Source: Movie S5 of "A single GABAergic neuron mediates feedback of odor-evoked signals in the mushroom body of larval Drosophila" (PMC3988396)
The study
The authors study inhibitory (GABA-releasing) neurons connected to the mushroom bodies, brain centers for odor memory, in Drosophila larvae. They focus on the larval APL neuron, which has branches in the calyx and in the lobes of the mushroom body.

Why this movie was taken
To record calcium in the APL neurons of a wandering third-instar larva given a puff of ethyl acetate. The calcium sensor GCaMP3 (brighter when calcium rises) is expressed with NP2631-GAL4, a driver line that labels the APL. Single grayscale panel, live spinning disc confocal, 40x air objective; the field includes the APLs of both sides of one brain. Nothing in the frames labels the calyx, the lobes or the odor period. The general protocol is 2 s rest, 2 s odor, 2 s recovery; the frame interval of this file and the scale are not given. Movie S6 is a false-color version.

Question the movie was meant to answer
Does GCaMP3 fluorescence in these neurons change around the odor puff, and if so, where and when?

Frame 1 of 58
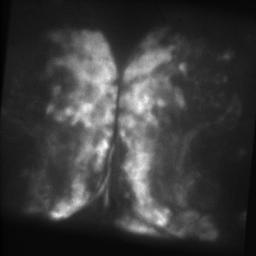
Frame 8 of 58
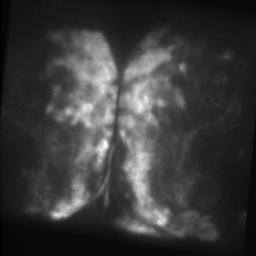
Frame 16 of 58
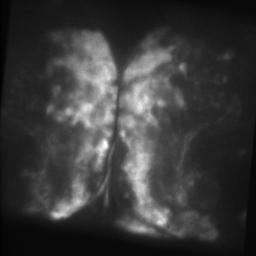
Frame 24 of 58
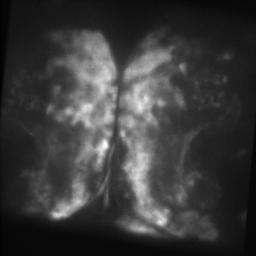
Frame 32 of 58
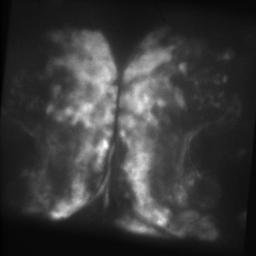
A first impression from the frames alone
Presumed lobe-side branches lead the presumed calyx puncta. Seen in frames: the branches beside the tract ends are clearly brighter by frame 16, when the far-lateral puncta are only starting to rise; my notes put half-rise about one frame apart on both sides, with the process rising earliest near the branches. Established: larval Kenyon cells contact the APL in both calyx and lobes, and the APL contacts them back only in the calyx (PMC5856778). Inference: excitation may enter mainly in the lobes and reach the calyx through the connecting neurite, so feedback inhibition would report Kenyon cell output rather than calyx input. A slower local calyx input, or lower signal over background in the puncta, could give the same lag.

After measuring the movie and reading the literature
Larval APL: lobe branches respond before calyx
In the one larva and one odor puff filmed, calcium in both (2 of 2) APL neurons, which inhibit the fly's odor-memory centre, rises about one frame earlier in the lobe branches than in the calyx, and the calyx signal is also briefer, although the source paper says it could distinguish no timing difference; the cause is untested.

What cannot be settled comes first: this is one brain, one odor puff, two APL neurons, with no frame interval given and no second movie showing lobes and calyx together. The cause of the timing is untested.

The larval APL gathers Kenyon cell signals in the mushroom body lobes and releases GABA in the calyx. The authors wrote that they could distinguish no temporal difference between the two ends in this movie. Measurement finds one in 2 of 2 APLs. Lobe branches reach half of peak near frame 15.9, calyx near 17.15. The lag is 1.1 to 1.4 frames, visible from 10% of peak, with intervals clear of zero under flat and drift-corrected baselines. A lobe trace injected at calyx amplitude keeps its timing. The connecting process is early at its lobe end (15.5-15.7) and late at its upper end (17.0-17.5) on both sides. The calyx response is also briefer, by 5.1 frames on the left and 2.9 on the right.

Evidence against a clean story: 3 of 7 right lobe spots, on a dim rim, rise as late as the calyx, and without local background subtraction the right-side spot test is not significant. Dimmer lobe tiles rise later, and matching amplitude cuts the lag to 0.88 and 0.63 frame, with calyx later in 25 of 29 and 27 of 32 pairs. My first reading, that calyx tracks the square of lobe signal, leaned on an uncorrected drift; corrected, the power is 1.4-1.7 plus a delay near 0.4-0.6 frame, and on the right power alone barely beats delay alone.

So the observation stands and the interpretation is partly supported. Entry in the lobes with spread toward the calyx fits the order and the graded process, and the paper's Figure 3A shows no Kenyon cell contact on the main neurite, which favours spread along it. But pure spread does not explain the earlier calyx fall, so a mild threshold-like step is inferred. The paper's Kenyon cell block (Figure 5) silences output everywhere and cannot place the entry. Sensor nonlinearity and slower local calyx input remain open.

Nearest published work is the source paper itself, then compartmentalised adult APL (PMC7541083) and modelled delays in the locust equivalent (PMC7145415). New here is a larval timing order that the source reports as absent. Imaging voltage or a more linear sensor across odor strengths would separate sensor from neuron.

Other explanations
1) Indicator nonlinearity, smaller calcium looking late and short (about 20%). For: within the lobes, dimmer tiles rise later (r=-0.46 L, -0.51 R); matching amplitude shrinks the gap to 0.88 L and 0.63 R; right lobe pixels of dF/F 0.08-0.16 rise at 16.56-16.64 vs 16.91-16.98 in calyx, a gap of only about 0.3-0.4. Against: most matched pairs still show calyx later and nearly all narrower (29/29 and 31/32 on amplitude); no amplitude trend in calyx (0.01 L, 0.19 R). Background makes true dF/F unknown, so not excluded.
2) Independent, slower local input in the calyx (about 15%): not excluded; the graded process argues mildly against.
3) Compartment differences in calcium handling alone (about 12%): a thick process could rise late, but drift-corrected widths of lower and upper process are alike (23.1 vs 22.6 R, 22.8 vs 21.4 L), closer to a shift than to slowing.
4) Imaging artefact (about 3%): opposed by injection control, background subtraction and drift correction; codec-unchanged blocks are rare in the calyx areas (5 of 890 in the movie).

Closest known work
Nearest: PMC3988396 (source, opened): same recording and same lobe-to-calyx feedback model, but states no temporal difference. Left as new: the measured order, the graded latency along the process, and the briefer calyx response.
PMC7541083 (opened, passages): adult APL; activity attenuates between lobes and calyx after local stimulation; speculates that larval APL may be small enough for passive spread from lobes to calyx (~100 um); no larval timing in the passages read.
PMC7145415 (opened, passages): locust GGN model with attenuation and delays in signal propagation; simulated, another insect.
PMC8741211 (opened, passages): adult APL in calyx; no lobe-calyx latency in the passages read.
PMC5856778 and PMC10225628 (opened, passages): larval APL anatomy, contacts and behaviour; no APL timing in the passages read.
Larval connectome (Eichler 2017): not found in the search, not opened.

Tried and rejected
Square-law account of the whole calyx trace: weakened by the drift-corrected baseline (power 1.4-1.7 and a residual delay) and withdrawn. Pure delay or low-pass: worse than power with uncorrected baselines; on the right with corrected baseline, delay (0.070) is close to power (0.064), so only delay alone as an account of the narrower calyx is rejected. Small late lobe rise at frames 49-53 without calyx change: lobe R +1.25, lobe L +0.62, calyx -0.22 and +0.09, but weak on the left after ring subtraction (+0.24) and too small to test; not claimed. 'Lobes lead' as a rule for every spot: rejected, the dim right rim rises at 17.1-17.2. S7 and S9 cannot supply lobe timing. One run stopped on an indexing error before its process table; redone in a check.

